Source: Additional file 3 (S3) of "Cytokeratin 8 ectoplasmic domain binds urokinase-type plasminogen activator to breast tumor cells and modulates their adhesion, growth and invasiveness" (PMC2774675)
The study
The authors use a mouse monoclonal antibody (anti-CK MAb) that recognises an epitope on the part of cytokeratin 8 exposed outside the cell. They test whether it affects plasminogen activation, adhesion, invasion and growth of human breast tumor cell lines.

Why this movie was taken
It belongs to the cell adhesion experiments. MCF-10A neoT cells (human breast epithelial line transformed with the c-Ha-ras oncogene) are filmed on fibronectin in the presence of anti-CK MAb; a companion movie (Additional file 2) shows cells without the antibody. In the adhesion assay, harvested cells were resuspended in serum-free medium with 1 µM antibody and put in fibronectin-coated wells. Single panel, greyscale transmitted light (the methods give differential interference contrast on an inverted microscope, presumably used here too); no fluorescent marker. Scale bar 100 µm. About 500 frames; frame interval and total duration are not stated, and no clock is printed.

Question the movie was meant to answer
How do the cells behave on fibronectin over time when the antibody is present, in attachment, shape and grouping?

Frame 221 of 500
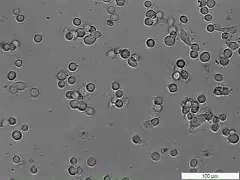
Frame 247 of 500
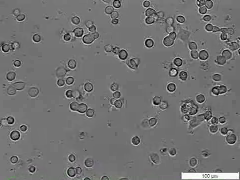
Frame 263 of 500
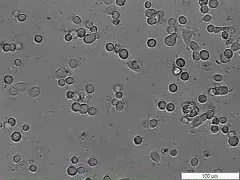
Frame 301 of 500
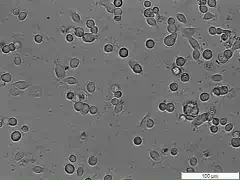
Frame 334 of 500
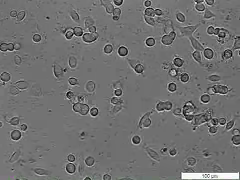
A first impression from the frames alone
Elongation passes from cell to cell after contact, like a spreading relay. Seen: a flat spindle extends its tip to the upper cell of a round pair by about frames 186-221. That cell becomes drawn out and pointed toward it by about frames 243-263, and the next cell in line elongates by about frames 271-343. Both changes follow contact, in spatial order, while the large round cell alongside stays round. The last cell in line rounds up again around frames 371-384. Inference: pulling through a cell-cell contact, or a contact signal, may tip a poorly spread cell into spreading. The notes treat this mainly as traction; the ordered relay is a stronger claim. Chance timing within a population that is spreading anyway remains possible.

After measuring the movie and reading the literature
No proof that touch passes on cell elongation
Three neighbouring tumour cells do lengthen one after another, but by frame 340 only 2 of 8 cells touching a spread cell had lengthened (the two in the claim) against 7 of 20 without such contact, so a touch-driven relay is not shown; at most the first cell is pulled into line.

Tests that are missing come first. Whether one cell's lengthening causes the next needs cutting or blocking the contact, which a movie cannot give. The test that could be run, touched against untouched cells, gave no support.

What is seen. Newly seeded MCF-10A neoT cells with anti-cytokeratin antibody settle on fibronectin and many turn from round to spindle or polygon. A spindle reaches the upper cell of a round pair at about frames 185-197 and broadens. The upper cell is egg-shaped from about 230 and clearly elongated from 266; the lower from 306, after a passing rise near 270, and it is round again by 380. The upper cell comes first in 11 of 12 analysis settings and ties in one, but the delay varies from 0 to 60 frames. The large neighbour stays round.

Step one looks partly mechanical. The upper cell's axis swings to within 12 degrees of the line to the spindle, and it moves 3.8 pixels towards it, more than 19 of 20 cells without spread-cell contact. Pulling is an inference from one cell. Its traced area also grows, which suggests spreading of its own.

Step two does not fit a relay. The two lower cells had touched since about frame 40, and the lower cell's point is at its free end. That resembles polarity away from a contact, known in neural crest.

Across the field, by frame 340, 7 of 20 cells without contact with a spread cell had elongated, against 2 of 8 touching one; those two are the cells in the claim (p = 1.0). Without them it is 0 of 6 (p = 0.15). An isolated cell became a long spindle untouched, and round cells sat against spread ones for 100 frames or so unchanged.

Evidence against my reading: at stricter thresholds the upper cell elongates before every counted untouched cell, 272 against 280 or later, so contact may have advanced it. Counts after 340 are 4 of 8 and 8 of 20, with merged contours in two touched cells. Contact was scored by eye. A moderate effect is not excluded.

The no-antibody movie hardly spreads, so it tests nothing here. The paper, read in full, reports antibody-promoted spreading and nothing on contact or order. Orientation by neighbours is established elsewhere.

Conclusion, limited to these 28 scored cells in one field: a relay is not supported; spreading in the same period plus likely local pulling on one cell is the better account.

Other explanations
1. Contact-triggered relay through both steps: about 8%. For: upper before lower in 11 of 12 settings; upper earlier than all counted no-contact cells at stricter thresholds. Against: 2 of 8 touched against 7 of 20; lower cell touched the upper from about frame 40 and points away from it. 2. Passive traction through cell-cell adhesion: about 60% for the upper cell, 15% for the lower. For: alignment and movement. Against for the lower: tip at the free end; drift-corrected movement is away from the upper cell; spindle and upper cell look almost parted at about 245-251, though thin links are below resolution. 3. Contact-biased polarity, protruding away from the neighbour: about 15% for the lower cell. For: tail opposite the contact, axis within 12 degrees of the upper-lower line in 8 of 9 sampled times from 280 to 360 (21 degrees at 330). Against: one cell; isolated cells polarise too. 4. Artefact: under 5% for the shape changes (visible in consecutive panels); substantial for the exact delay of step two (0-60 frames by setting).

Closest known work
Nearest: PMC2711623 (opened, passages): contractile cells on strain-stiffening fibrin turn their long axis towards the nearest neighbour as distance falls. Same: a neighbour orients a cell, as for the upper cell. Differs: other cell types, acting through a soft gel, populations measured. PMC2774675 (source, read in full): same movie and spreading; no contact analysis. PMC2913244 (opened, passages): N-cadherin contact inhibits protrusion at the contact and promotes it at the free edge; resembles the lower cell's outward point; neural crest, with molecular evidence. PMC6625547 (opened, passages, review): cadherin junctions transmit pulling and steer protrusion; cites Weber 2012 on a cadherin-keratin complex (PMC3264825, not available, a check, not read). Left as new: only one example, in antibody-treated MCF-10A neoT cells, of a pair lengthening in line with a spreading cell. Eight searches did not find a spreading relay through newly seeded round cells.

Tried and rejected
First tracking of the lower cell (15 px limit) merged it with neighbours; redone with 10.5 px. Tracks 7, 20, 24, 29, 32, 45 and 49 excluded after overlay review; 16 crowded or ambiguous cells kept out of the comparison, of which 5 had onsets by 340. Remaining slips: cell 9 at 340; 23, 25 and 43 merge with partners late. S2 contours jump in places, so only a coarse statement is made. Contour gaps were not used to date first contact. A check failed on a syntax error and was rerun as a check.

